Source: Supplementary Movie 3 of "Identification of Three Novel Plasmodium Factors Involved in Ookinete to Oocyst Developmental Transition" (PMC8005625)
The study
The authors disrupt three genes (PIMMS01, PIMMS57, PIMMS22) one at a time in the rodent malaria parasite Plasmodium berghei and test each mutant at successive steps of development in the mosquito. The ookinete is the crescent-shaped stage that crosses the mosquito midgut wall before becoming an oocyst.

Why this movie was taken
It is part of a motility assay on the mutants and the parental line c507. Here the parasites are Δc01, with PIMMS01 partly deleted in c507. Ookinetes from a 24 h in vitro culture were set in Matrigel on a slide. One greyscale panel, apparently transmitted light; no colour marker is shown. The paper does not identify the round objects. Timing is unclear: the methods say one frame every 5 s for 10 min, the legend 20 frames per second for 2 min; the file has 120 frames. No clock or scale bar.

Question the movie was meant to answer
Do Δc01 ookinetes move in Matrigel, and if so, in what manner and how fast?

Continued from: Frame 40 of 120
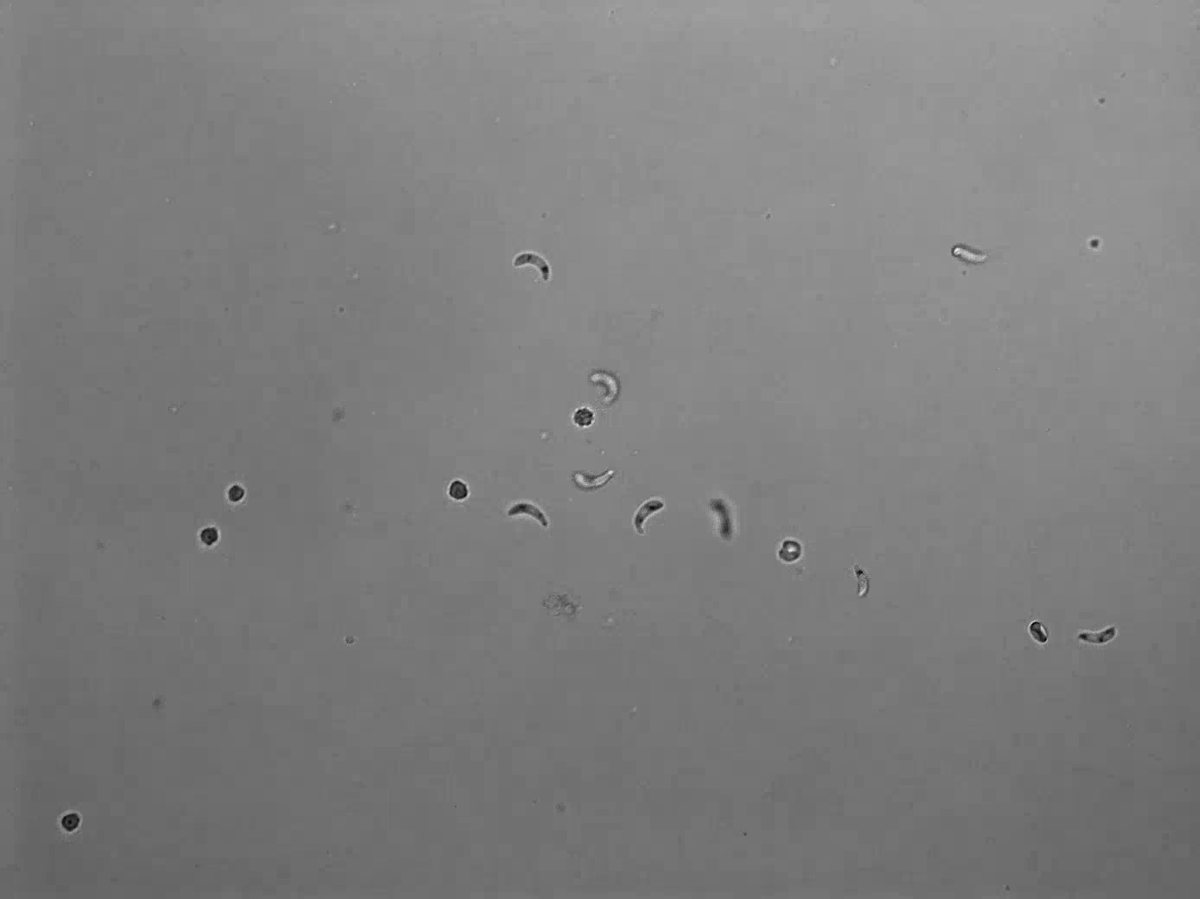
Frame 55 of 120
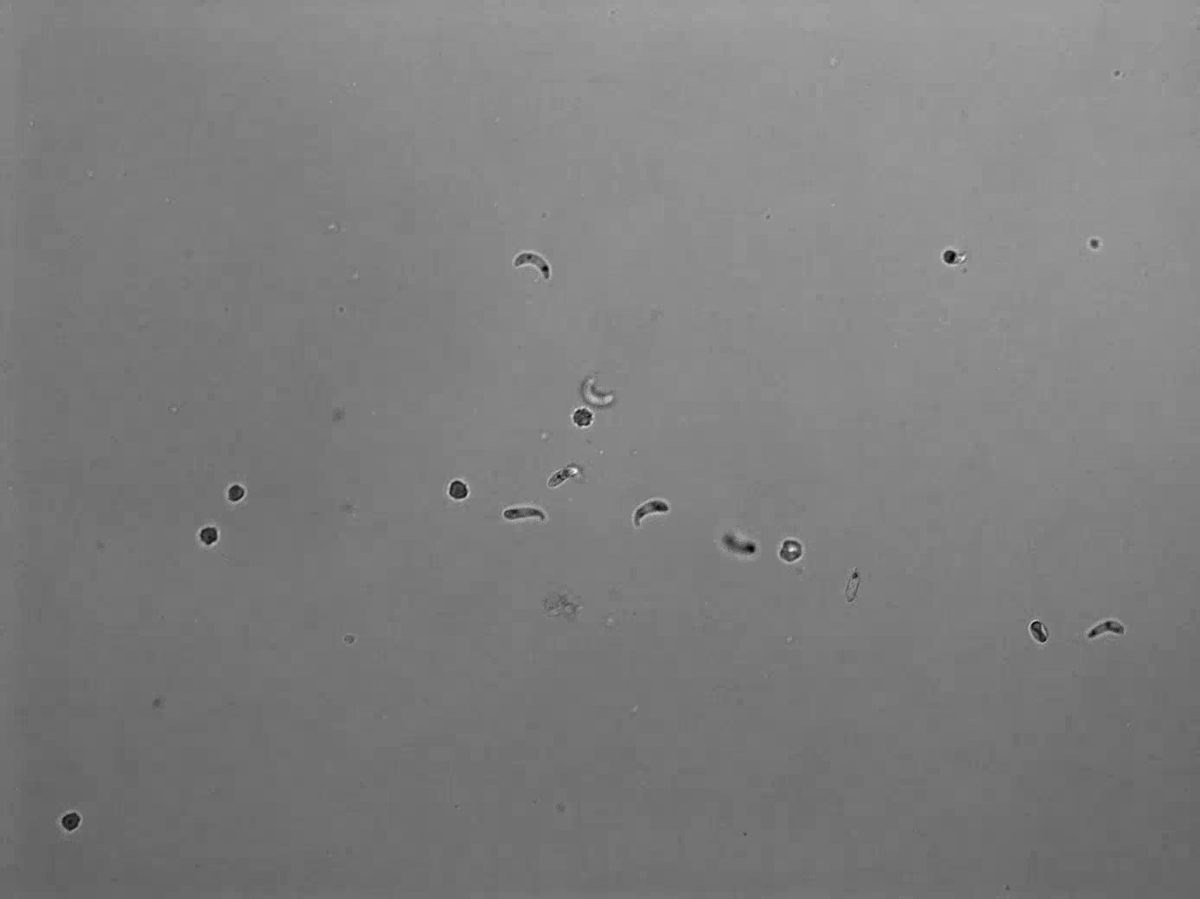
The Δc01 ookinetes now show repeated reversals of curvature, strengthening the case for corkscrew gliding. The former upper partner, concave-up at the start, becomes nearly straight, then tips into a short concave-down hook before levelling out. It last showed that rod-to-hook sequence about 22 to 24 frames earlier, so one full turn takes close to 2 min at 5 s per frame; the published wild-type helical period in Matrigel is 1.6 ± 0.4 min (PMC4286792). The far-right cell also flips from concave-up to concave-down, but barely travels, so rolling and advance are not tightly coupled.

The blurred former lower partner straightens, flips its concave side and moves about 0.7 body lengths, now turning counterclockwise. Rolling can reverse a cell's projected turning, so its earlier clockwise turn needs no opposite viewing side.

The out-of-focus crescent continues its tight circle for about half a turn. The crescent below the former upper partner no longer travels but swings slowly back clockwise. The upper-right cell ends nearly end-on, probably heading through the gel's depth. The cell left of the former pair flattens from an arch, probably a slow roll, so it is not inactive; the uppermost central cell still is.

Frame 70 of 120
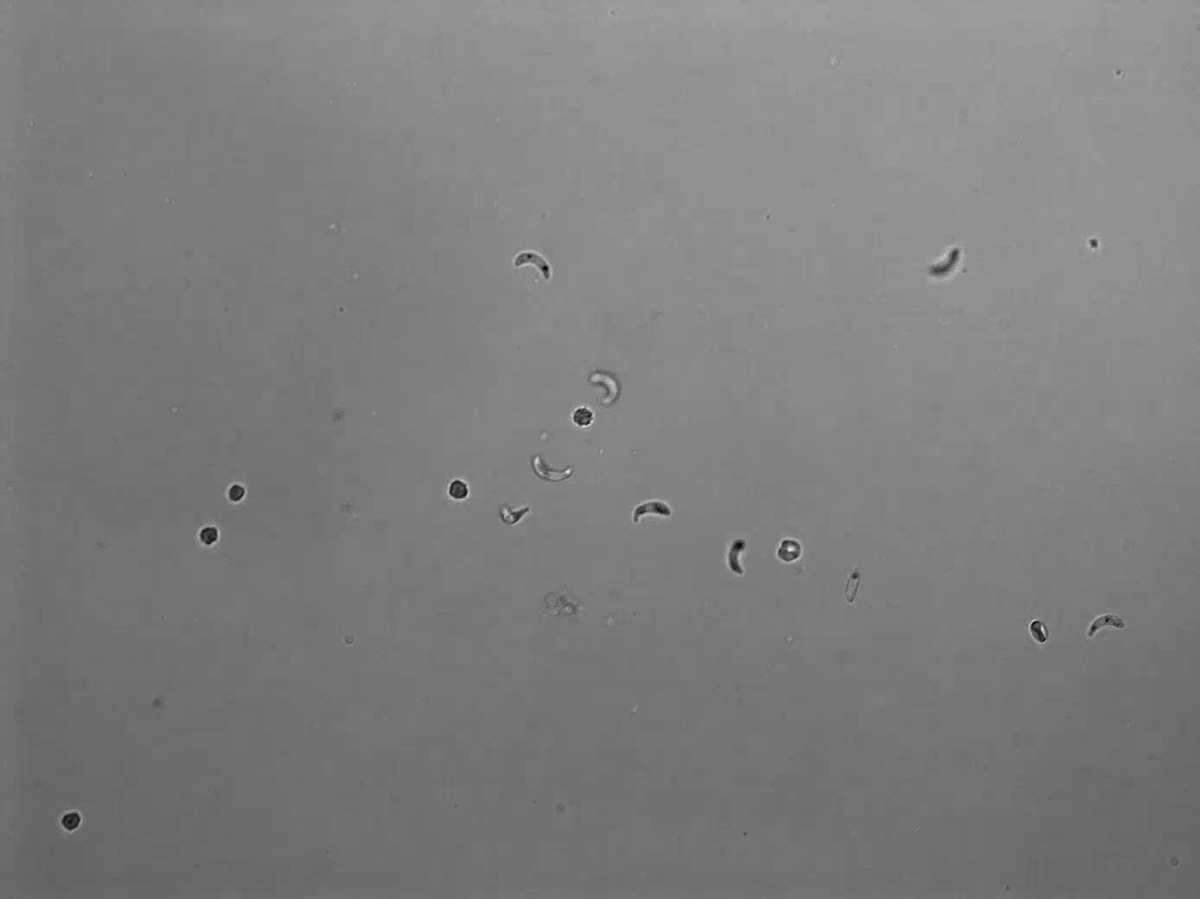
The Δc01 ookinetes are now moving through the gel's depth as well as across it. The upper-right cell, as suspected, was heading along the optical axis: it closes to a compact end-on profile, then reopens as a blurred crescent that is dark where it had been bright, as expected if it now lies on the other side of the focal plane. The former lower partner also passes end-on, then reappears upright and sharper, so it has probably moved toward the focal plane. Because their in-plane shifts are small, projected speed underestimates such cells.

The former upper partner advances about 0.4 body lengths while reopening from a short tilted rod into a concave-up crescent, its posture nearly 30 frames ago. The roll therefore continues, but more slowly than the 22 to 24 frames of its last turn, after a long spell with little change of shape. The cell left of the former pair now foreshortens and flips concave-up, so its slow phase was not a motor failure.

The out-of-focus crescent turns somewhat less than another half circle counterclockwise. The crescent below the former upper partner swings slightly clockwise without travelling, and the uppermost central cell remains still.

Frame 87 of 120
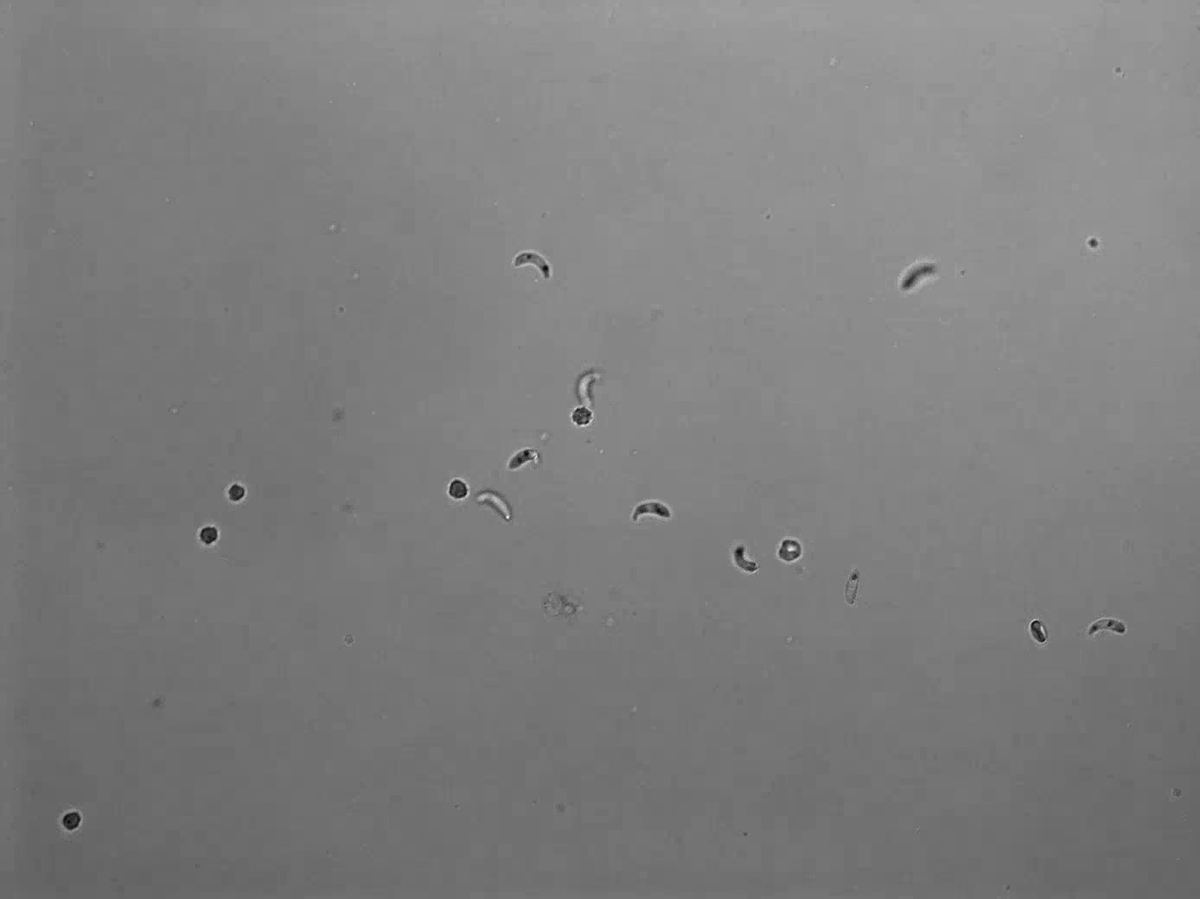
Δc01 ookinetes keep coupling rolling to forward glide, and the roll cycle is now recurring in one cell. The former upper partner goes from concave-up through upright to the short, bright-ended, concave-down hook it showed about 31 frames earlier, having advanced leftward by about 0.65 body lengths (between 4 and 5 µm/min under the earlier assumptions). A rigid crescent driven along a helix should revisit its postures this way.

The blurred upper-right cell moves a similar distance while passing from concave-up through nearly straight to concave-down, so it has resumed in-plane corkscrewing after its excursion in depth. The cell left of the former pair passes through an end-on V, reopens into a long arch and glides about half a body length toward the neighbouring round body, confirming its motor works.

The out-of-focus crescent turns about a third of a circle counterclockwise, then nearly stops turning as its lower end creeps up to the crenated body and its arc opens wider. Obstruction is possible, but an adhesion-related pause would look similar. The former lower partner pivots and foreshortens; the uppermost central cell stays still.

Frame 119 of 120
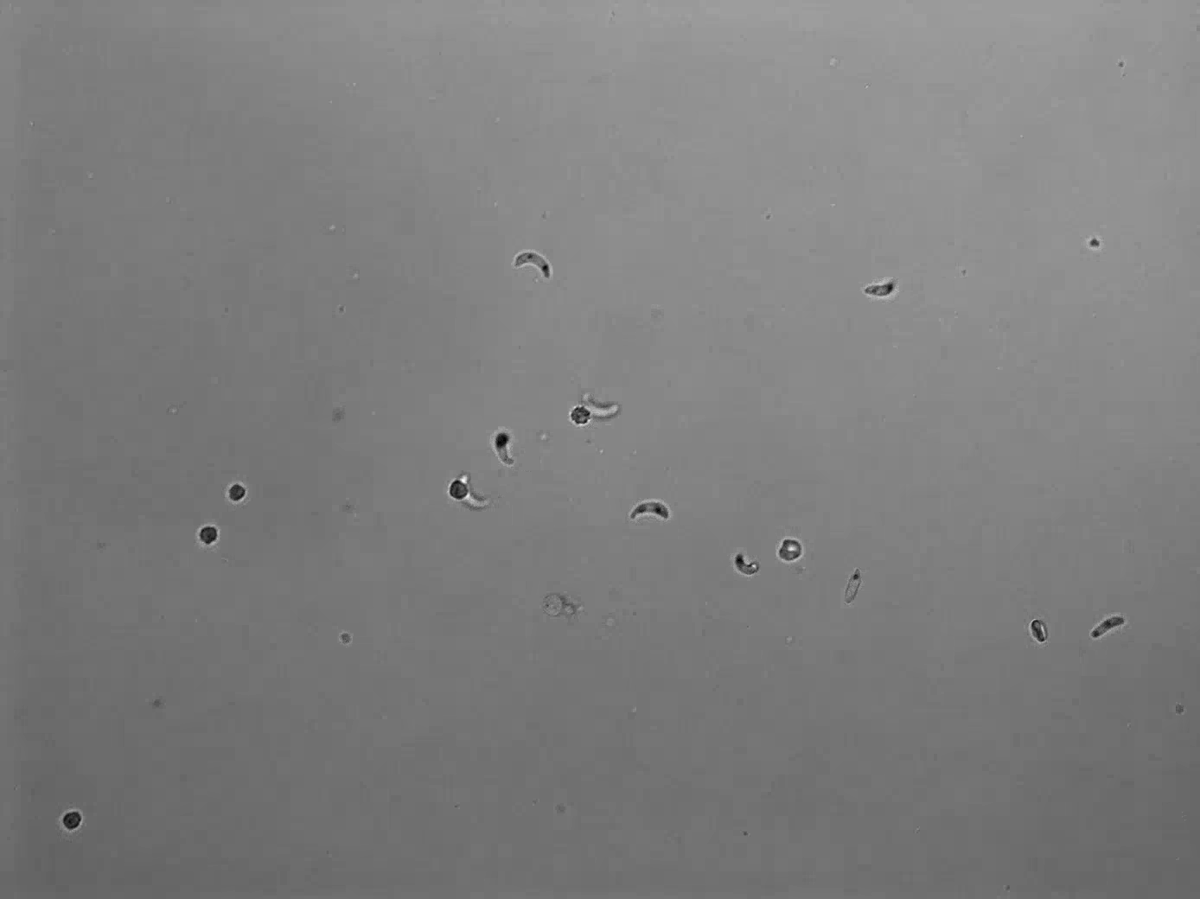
Δc01 ookinetes are still corkscrewing as the recording ends. The upper-right cell gives the clearest cycle: its arch, V-shaped and near-straight profiles each recur about 21 frames later. At 5 s per frame that is 1.75 min, close to the wild-type helical period of 1.6 ± 0.4 min (PMC4286792), which favours the 5 s timing. It advances about 0.6 body lengths per roll and 0.85 overall (a little over 3 µm/min), slower than before, and sharpens, probably having also moved in depth. The former upper partner runs from hook through concave-up to upright again, so its motor is still cycling, though more slowly.

The out-of-focus crescent resumes its counterclockwise circle, by about a quarter turn, by feeding its body around the crenated one. Its leading end emerges first, then the cell forms a sharp bend that stays at the obstacle while the rear shortens, so the body probably flexes here instead of rotating as a rigid arc. The cell left of the former pair brings its leading end over or under its neighbouring round body without displacing it. The cell beside the bright round body, long stalled, rolls briefly and returns to its earlier posture. The far-right cell rolls with little travel; the uppermost central cell never moves.

PIMMS01 disruption therefore leaves helical gliding working in many of these cells, but subtle speed defects need the c507 comparison.

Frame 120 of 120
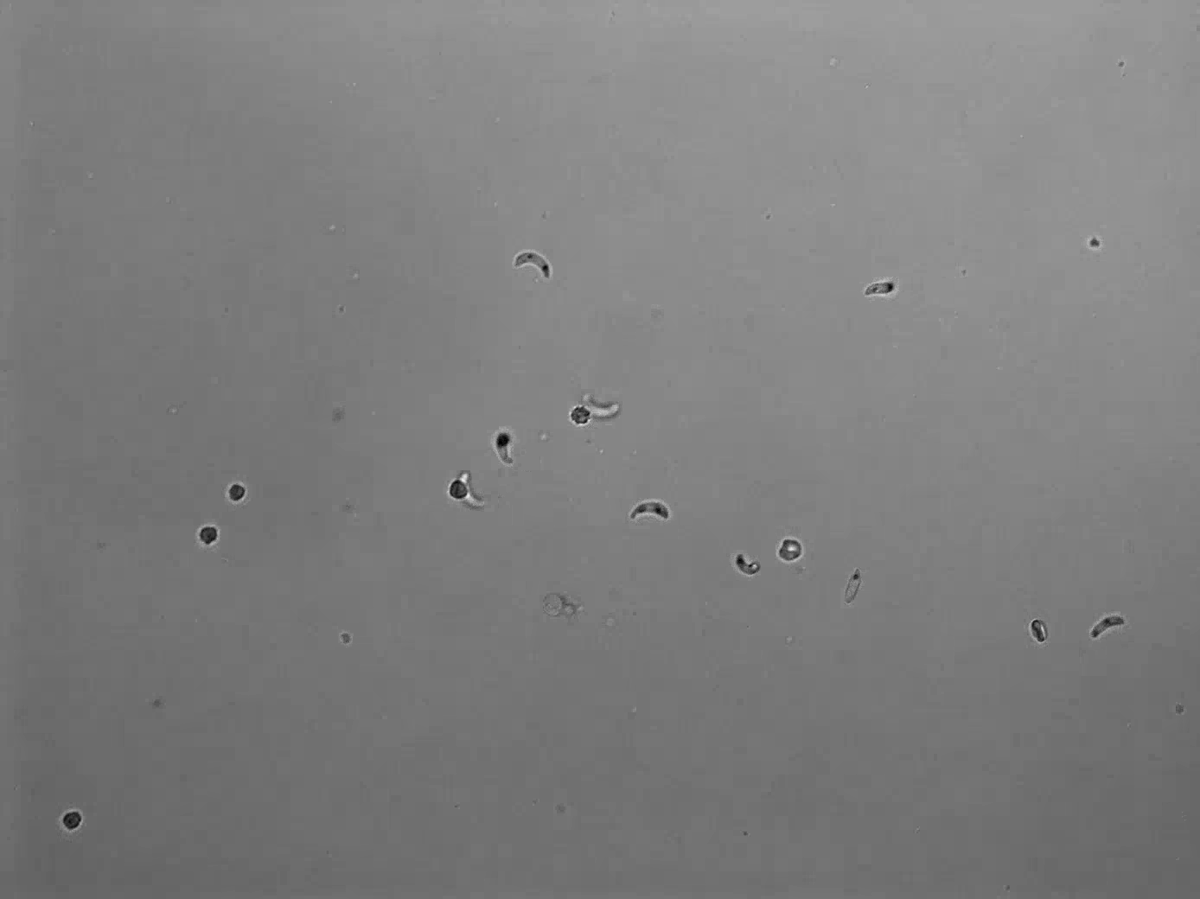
The Δc01 ookinetes are still rolling in the final frame, so the motor has not run down during the recording. The upper-right cell goes from slightly concave-up to slightly concave-down in this single step, with almost no forward shift. At the roughly 21-frame cycle estimated earlier, one step is only about 17° of roll, but a stiff crescent near its edge-on view needs only a small rotation to reverse its apparent curvature. The far-right cell also looks slightly more curved without travelling, consistent with a small roll, though tilt or bending could look similar. The cell passing the round body left of the former pair pushes its leading end a little farther out on the far side, so it is still gliding.

The other parasites change too little to interpret, and the uppermost central cell remains still. That cell could be unattached, inactive or dead; the movie cannot tell which. This step adds no useful speed estimate and leaves the conclusion unchanged: many of these mutant cells glide helically, with clear differences between individuals.

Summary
These Δc01 ookinetes glide, roll and turn through Matrigel. From other work, an actin-myosin motor in the pellicle pulls surface adhesins rearward, and microtubules keep the crescent curved; disrupting actin with cytochalasin D stops most of this motion (PMC4286792). In Matrigel that drive should roll and advance the cell together.

By frame 4 several cells were moving, and by frame 12 (about 1 min at 5 s per frame) the end-to-end pair had separated. By frame 17 two cells had passed through an end-on view, and by frame 40 (about 3 min) the same two had coupled half a roll to forward travel. The former upper partner first rolled once in 22 to 24 frames (about 2 min) and later in about 30; the upper-right cell later cycled in about 21. Both finished about three and a half body lengths from their starts.

Other cells behaved differently. The out-of-focus ookinete circled about once in 30 frames, then paused and fed itself around the crenated body. The cell left of the pair started late, after about frame 45, and reached a round body. The crescent below the pair pivoted in an early burst, shifted sideways, then only swung slowly back. The uppermost central cell never moved.

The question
Yes: many Δc01 ookinetes move in Matrigel, by gliding that is probably helical. Frames 25–55 and 87–119 show it best, as cells advance while their curvature repeatedly reverses and their postures recur. One focal plane cannot prove a helix or its handedness.

Speed is answered only partly. Assuming a 10 µm cell and 5 s per frame, the two best travellers average about 3.5 µm/min net, with stretches near 6. Published wild-type values in Matrigel are about 6 to 7 µm/min in several studies, and 10.5 µm/min along the path in a 3D assay (PMC4286792), so the fast stretches fit but the net rate is lower. Travel in depth makes the projected figures underestimates. The legend's 2 min would make everything five times faster; the roll periods fit wild type at 5 s per frame. In the parental c507 movie, three ookinetes I followed also rolled and passed end-on, and covered about one to three body lengths net, so the best mutant cells do no worse if the magnification matches. Nine elongated cells in one field cannot exclude a subtle defect.

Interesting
1. One ookinete circles counterclockwise while others corkscrew, then pauses for some 15 frames at the crenated body and bends sharply around it. It may be gliding on the glass or a gel boundary, so the substrate would set the path; on very soft gels, ookinetes circle more than they go straight (PMC8033522). I am sure of the circling and the bend, but not the cause. Z-stacks with a labelled glass surface would test it.

2. Rolling and advance are loosely coupled: the far-right cell reorients repeatedly with little travel, while others gain about 0.6 body lengths or more per roll. Adhesion may slip, or the cell may be advancing in depth. I am moderately confident. 3D tracking in gels of different density, in Δc01 and c507, would separate these.

3. Cells start and stop independently: one begins late, one stops travelling after a burst, and the cell beside the bright round body stalls between frames 55 and 120 apart from one brief roll near frames 90–98. Local adhesion or differences in calcium or cGMP signalling could explain this; ookinete gliding depends on cGMP-dependent protein kinase (PMC3942320). The asynchrony is clear, its cause a guess. Calcium-reporter parasites, longer recordings and a viability dye would help.

